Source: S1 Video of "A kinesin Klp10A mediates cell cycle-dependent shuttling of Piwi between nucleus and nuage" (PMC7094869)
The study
The authors look at piRNA pathway proteins, which protect the germline from transposons, in mitotically dividing germ cells of the Drosophila melanogaster testis, and at the role of the microtubule-depolymerizing kinesin Klp10A.

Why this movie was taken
It is the wild-type recording, to be compared with a klp10A knockdown movie. Spermatogonia (germ cells that divide with incomplete cytokinesis) are filmed live through mitosis in a dissected testis tip, by confocal microscopy. Green is GFP-Piwi, a piRNA pathway protein; red is mCherry-Vasa, a marker of nuage, the cytoplasmic granules where part of the pathway operates. The right panel is the merge; the left grey panel is not labelled but appears to be GFP-Piwi alone. The paper notes that somatic nuclei are also Piwi-positive. Z-stacks of 9 steps, 0.5 µm apart. The printed clock is min:sec, from -09:58 to 33:47, with 0 at anaphase B onset; 27 frames. Scale bar on the first frame 5 µm.

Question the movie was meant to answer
Where are Piwi and Vasa in spermatogonia during and after mitosis, and does the composition of nuage change over this time?

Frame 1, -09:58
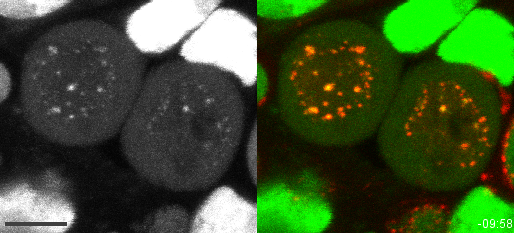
Drosophila spermatogonia divide in synchrony as connected cysts and rely on the piRNA pathway to restrain transposons. In germ cells generally, Vasa, an RNA helicase, helps process transposon transcripts in nuage at the cytoplasmic face of the nuclear envelope, while Piwi loaded with piRNA enters the nucleus and silences transposons at chromatin. The envelope normally keeps these two compartments apart, so mitosis offers Piwi a chance to meet nuage. The movie asks whether that happens and how long it lasts, as a baseline for losing Klp10A.

The two large germ cells are already in mitosis, about ten minutes before anaphase B. Neither concentrates Piwi in a nucleus; Piwi fills each cell almost evenly, so the nuclear barrier has presumably become permeable. A darker patch in one cell is probably condensed chromosomes that exclude Piwi. Vasa granules still outline the former nuclear region, perhaps held by envelope remnants around the spindle, and many contain Piwi, most clearly the larger ones. Nuage therefore already has a mixed composition. By contrast, an apparently interphase germ cell at the edge has Piwi inside its nucleus and Vasa-rich granules around it, with little evident Piwi. The intensely Piwi-positive nuclei nearby are probably somatic; their signal is saturated here.

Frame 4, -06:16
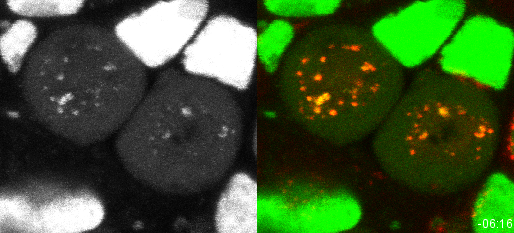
Both germ cells are still in mitosis before anaphase, and their nuage is coarsening while it stays mixed with Piwi. The many small Vasa granules give way to fewer, larger clusters. In the upper cell, granules gather into an elongated, Piwi-rich aggregate at one side of the spindle region. In the other cell, a prominent Piwi-Vasa body sits beside the chromosomes, with smaller groups flanking them. Granules probably meet and stick or fuse as they move in the spindle region, perhaps carried by microtubules or shifting membranes, although some granules may simply have changed focal plane.

The Piwi-poor patch in the lower cell now lies nearer the middle of its granules, consistent with chromosomes gathering toward a metaphase plate, but chromatin is not labelled. Diffuse Piwi still fills both cells, so no nuclear import has resumed. Its persistence in granules over nearly four minutes suggests a sustained association with nuage rather than a brief encounter. What holds Piwi there is not shown.

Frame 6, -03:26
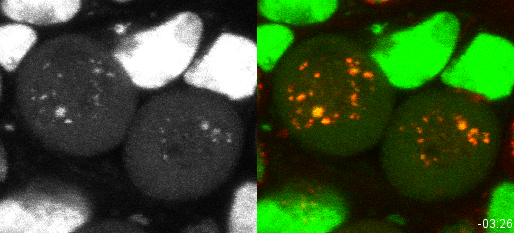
Nuage in both germ cells now lies in two uneven groups around a granule-poor centre. In the upper cell, the scattered ring of Vasa granules has become two bands flanking a cleared centre. In the lower cell, the large Piwi-Vasa body has moved from above the chromosome region to join the cluster on one side, while smaller granules remain opposite. The spindle probably fills the centre and confines granules to its surroundings, so these groups may be a slice through a shell of nuage rather than shares set aside for each daughter. The spindle is not labelled. A faint Piwi-poor patch, seen repeatedly at the rim of the upper cell's granule zone between the two bands, could be a spindle pole or chromosomes, and would fit bands lying along the spindle's sides.

The elongated aggregate in the upper cell rounded into a compact body within about 90 seconds and stayed that way, suggesting that nuage can reshape or fuse, perhaps as a liquid-like condensate. Piwi remains in these large bodies and diffuse throughout both cells. The Piwi-poor patch in the lower cell now sits off-centre, which weakens my earlier metaphase-plate reading.

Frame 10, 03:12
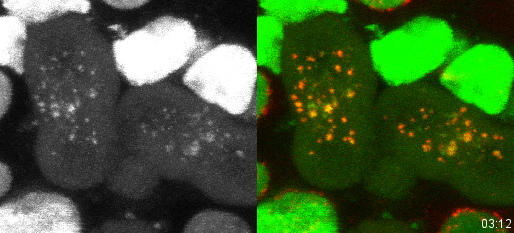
Both germ cells have entered anaphase B and are stretching, probably because sliding spindle microtubules push the poles apart while the cortex reshapes. The upper cell lengthens from about 11 to 13.5 µm within two minutes of onset and reaches about 14.5 µm by 03:12, when shallow waists suggest that furrows are starting. A rounded lobe between the two cells may be a bleb, as expected when the cortex contracts.

At anaphase onset, nuage spreads through the previously granule-poor centre, and the granules in view roughly double in number, so the coarse clusters of -03:26 to -01:50 do not last. Clusters may be breaking up as the spindle reorganizes, but total Vasa in view also rises, so part of the gain is probably a change of focal plane. The upper cell lengthens roughly at right angles to the line joining its two earlier bands, so those bands probably flanked the spindle. Granules now extend along both cells but largely spare their far ends, and the brightest Piwi-Vasa bodies lie near the middle. The Piwi-poor patch at one end of the upper cell was already there before anaphase, so it is not simply newly separated chromosomes; it may be the polar half of the spindle with its chromosomes. The lower cell now shows a similar patch toward its outer end. Piwi remains in nuage and diffuse throughout the cells, so nuclear import is not yet evident.

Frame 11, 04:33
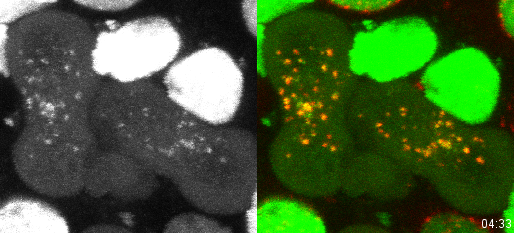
Both germ cells are now in cytokinesis. The shallow waists of 03:12 have deepened into furrows on both sides of each cell, giving dumbbells with rounded ends, as expected when an actomyosin ring tightens around the spindle midzone. In spermatogonia these furrows normally stop short of abscission and leave ring canals; here the necks are still broad.

Nuage has not separated cleanly into two sets. Many Piwi-Vasa granules lie at or near the waists, where the larger bodies now look like clusters of smaller granules, perhaps gathered by midzone microtubules or squeezed together by the narrowing neck. In this view, the upper cell has about 25 granules above its waist and 7 below, but the brightest cluster sits close to the waist and is not yet committed to a daughter, so inheritance cannot be judged. Piwi remains diffuse and in nuage, with no nuclear accumulation.

The lobe between the two cells has widened and become scalloped; it looks like cortical blebbing, but its parent cell is unclear and a neighbouring germ cell entering the plane is also possible.

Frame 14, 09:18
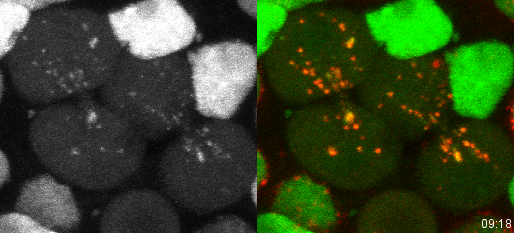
Cytokinesis has turned each germ cell into a pair of rounded daughters, and the nuage that lingered at the midzone has been shared out. By 07:43 the furrows had narrowed to thin necks threaded with Piwi-Vasa granules, perhaps held among bundled midzone microtubules; in this paper's tubulin-labelled movie of a wild-type germline stem cell, Piwi granules lie along such a bundle. By 09:18 the necks are mostly clear, with only a faint haze between the upper pair. Open bridges are expected here, but this plane cannot show whether they remain open.

Many granules now lie on the bridge-facing side of each daughter, some in arcs that may follow re-forming nuclear envelopes. The upper pair's skew has narrowed as granules near the waist ended up in the lower daughter: about 3.5 to 1 in granule number at 04:33, it is now about 1.4 to 1, or 1.5 to 1 in Vasa. The other pair differs almost as much in Vasa, so a modest inequality in one plane is not special to one division. Piwi remains diffuse, without clear nuclear import, and the granules hold as much Piwi relative to Vasa as they did before anaphase.

The scalloped lobe merged into the upper cell's lower daughter, so it was probably that daughter's blebbing cortex.

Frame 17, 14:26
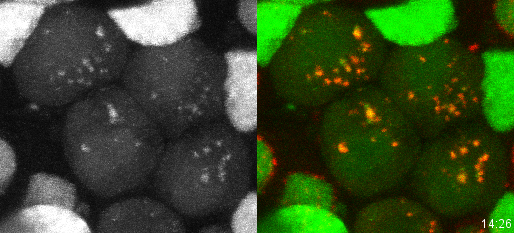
All four daughters appear to be starting to rebuild their nuclei and import Piwi. At 09:18 diffuse Piwi was almost even; by 12:35 a faint, broad Piwi-richer zone is emerging, and at 14:26 it is visible in each daughter, with Piwi roughly twice as high in the zone as in the outer cytoplasm. Its edges are soft and the contrast small, as expected if re-formed envelopes and working pores have only begun to concentrate Piwi. No envelope or chromatin marker confirms this.

The Vasa granules lie mostly beside these zones, so nuage seems to be settling against one face of each new nucleus rather than encircling it. In three daughters that face is still biased toward the sister cell, but in the lower-right daughter the granules have swung round to a side that no longer faces its sister. Piwi remains in the granules at an unchanged ratio to Vasa, especially in the large bodies, so import begins before nuage loses its Piwi. The upper pair still differs by about 1.5 to 1 in Vasa in view; one plane cannot show whether the sisters exchange granules.

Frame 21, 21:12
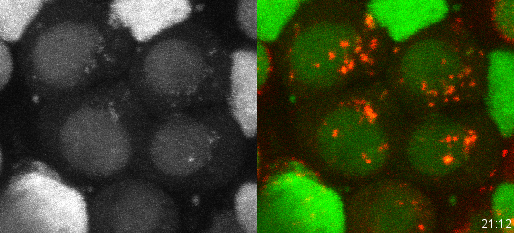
The daughters are re-establishing separate Piwi and Vasa compartments: Piwi returns to the nucleus while Vasa stays in nuage. The faint zones of 14:26 become clear nuclei by about 16:13–18:08, and by 21:12 all four are rounded and well defined against Piwi-poor cytoplasm, as expected once sealed envelopes and pores sustain import.

Nuage loses Piwi later but quickly. Granule Piwi holds until about 16:13, then falls by roughly two-thirds by 21:12, while Vasa in the granules barely changes. The timing differs between bodies: some dim by 18:08, whereas a large body in one lower daughter is still Piwi-rich at 19:53 but mostly Vasa by 21:12, with only a small Piwi spot left. Bleaching alone would not explain nuclei holding their Piwi as granules dim. Cytosolic Piwi falls only by about a quarter over the same minutes, and its earlier decline left granule Piwi unchanged, so nuage does not simply follow the cytosolic pool. Perhaps Piwi dissociates slowly once import lowers that pool, or its release is triggered, for example by piRNA loading; the movie cannot separate these.

Vasa granules remain clustered mainly at one side of each nucleus, some along its edge, so nuage changes composition without dissolving.

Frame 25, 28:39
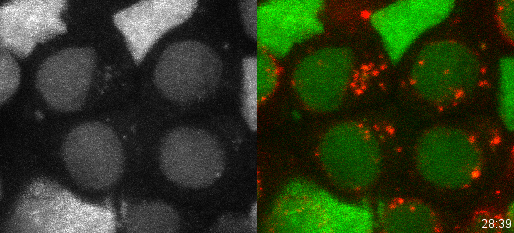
The daughters have nearly completed the return to interphase compartments, with Piwi in the nucleus and nuage made mostly of Vasa. Granules in the upper daughters and in the lower-left one still carry visible Piwi at 22:01, but most have faded by 23:45–26:21. At 28:39 only weak traces remain, including in the upper-left cluster and in one granule at the lower-right nucleus, so about six-sevenths of the granule Piwi present at 16:13 is gone. The nuclei do not brighten much, but their edges sharpen as cytoplasmic Piwi falls. Import has probably drained most of the cytosolic pool, which would leave little Piwi to return to nuage, although the larger part of the loss from nuage came before the cytosol was this empty. Bleaching may contribute, but nuclear Piwi holds up.

Most Vasa granules that overlay the nuclei at 21:12 now lie along their edges, and a faint Vasa rim appears around several, suggesting that nuage is docking on the rebuilt envelope. A few still overlie the upper-right nucleus, perhaps on its upper or lower surface, and focal shifts could exaggerate the change. The upper-left daughter still keeps a loose cluster beside its nucleus. This arrangement resembles the interphase germ cell seen at the start, so Piwi-rich nuage looks like a temporary, mitosis-linked state.

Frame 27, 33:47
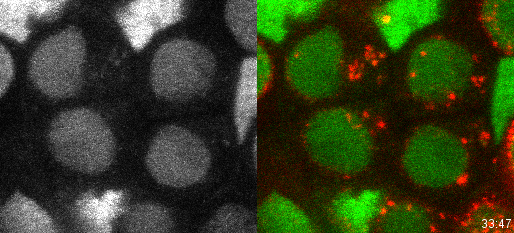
The daughters have settled into the interphase arrangement, with Piwi held in the nucleus and Vasa in nuage at or near its surface. The last Piwi traces are fading: the spot in the granule beside the lower-right nucleus is gone by 31:22, and those near the lower-left nucleus by 33:47, while the Vasa there persists. Only a faint Piwi haze remains in the upper-left cluster. All nuclei, including the somatic ones, look brighter and grainier at 33:47, so this is probably a display or gain change rather than renewed import.

Nuage is still being rearranged. The loose granules beside the upper-left nucleus gather into a few tighter clumps, probably by sticking or fusing, whereas granules along the other nuclei mostly keep their places, as if docked on the envelope.

In this wild-type cyst, Piwi therefore shares nuage during mitosis, leaves it mostly between about 16 and 24 minutes after anaphase B onset, and is almost gone from it by 34 minutes. Whether Klp10A controls this exit needs the knockdown movie.

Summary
In interphase, the nuclear envelope keeps most Piwi in the nucleus and Vasa in nuage around it. Mitosis suspends this separation. At -09:58, two spermatogonia already in division had Piwi throughout the cell and in Vasa granules, presumably because the nuclear barrier had opened. By -03:26, their granules had coarsened into fewer, larger Piwi-Vasa bodies; at anaphase onset, about twice as many granules were in view again.

After anaphase B began, the cells elongated, with waists by 03:12 and deep furrows by 04:33. Granules lingered near the midzone, then were shared between rounded daughters by 09:18. Faint Piwi-richer nuclear zones appeared at 12:35–14:26 and became distinct nuclei by 16:13–21:12.

Nuage kept its Piwi until about 16 minutes, lost most of it by about 24, and kept Vasa. By 33:47, Piwi was nuclear and Vasa granules lay mostly at or near nuclear edges. Nuclear import lowers cytosolic Piwi and may limit its return to nuage, but granule Piwi did not simply follow the cytosol, and exchange was not measured.

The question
Clearly for where the proteins are after anaphase, partly for the whole cycle. In mitosis, Piwi is diffuse and shares nuage with Vasa (-09:58 to 04:33). After division, nuage is still mixed, at an unchanged Piwi-to-Vasa ratio, at 09:18–16:13, even as import begins. It is mostly Vasa by 21:12–23:45 and nearly Piwi-free by 33:47, so its composition changes while the granules persist. Bleaching alone is unlikely, because nuclear Piwi holds up as granules lose it.

The movie starts after mitotic entry, so it does not show Piwi first joining nuage; the neighbouring interphase germ cell is only an indirect reference. It covers two dividing cells and cannot test Klp10A's role. In the paper's klp10A-knockdown movie, daughters regain nuclear Piwi more slowly and their granules still carry Piwi at about 35 minutes.

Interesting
1. Sharing of nuage is settled late. In the upper cell, one prospective daughter had about 25 granules and the other 7 at 04:33, yet by 09:18 the difference was only about 1.4-fold, while the pair's total Vasa in view stayed steady. Granules held near the midzone probably even out the shares. I am fairly sure of the change in view, less of whole-cell content, since this is one plane. Whole-volume Vasa measurements across many sister pairs would test it.

2. Piwi import begins before nuage loses Piwi, and the loss then outpaces the fall in cytosolic Piwi: about two-thirds against a quarter between 16:13 and 21:12. Nuage may hold Piwi through slow binding partners, or release may be triggered, for example by piRNA loading or a microtubule-linked step. The knockdown fits a delayed release, but its cytosol also stays Piwi-richer, so it does not separate release from import. I am fairly sure of the delay, unsure of the cause. FRAP of granules, blocked import and loading-defective Piwi could separate these.

3. Nuage coarsens before anaphase, disperses at onset, gathers near the midzone, then favours the bridge-facing side of daughters for a time. Microtubules could organize this: in the paper's tubulin-labelled stem cell, Piwi granules lie along the central spindle. I am fairly sure of the midzone pattern, less of the coarsening and dispersal, because focal shifts could mimic both. Tubulin imaging with acute depolymerization, plus faster volumetric tracking, would test this.

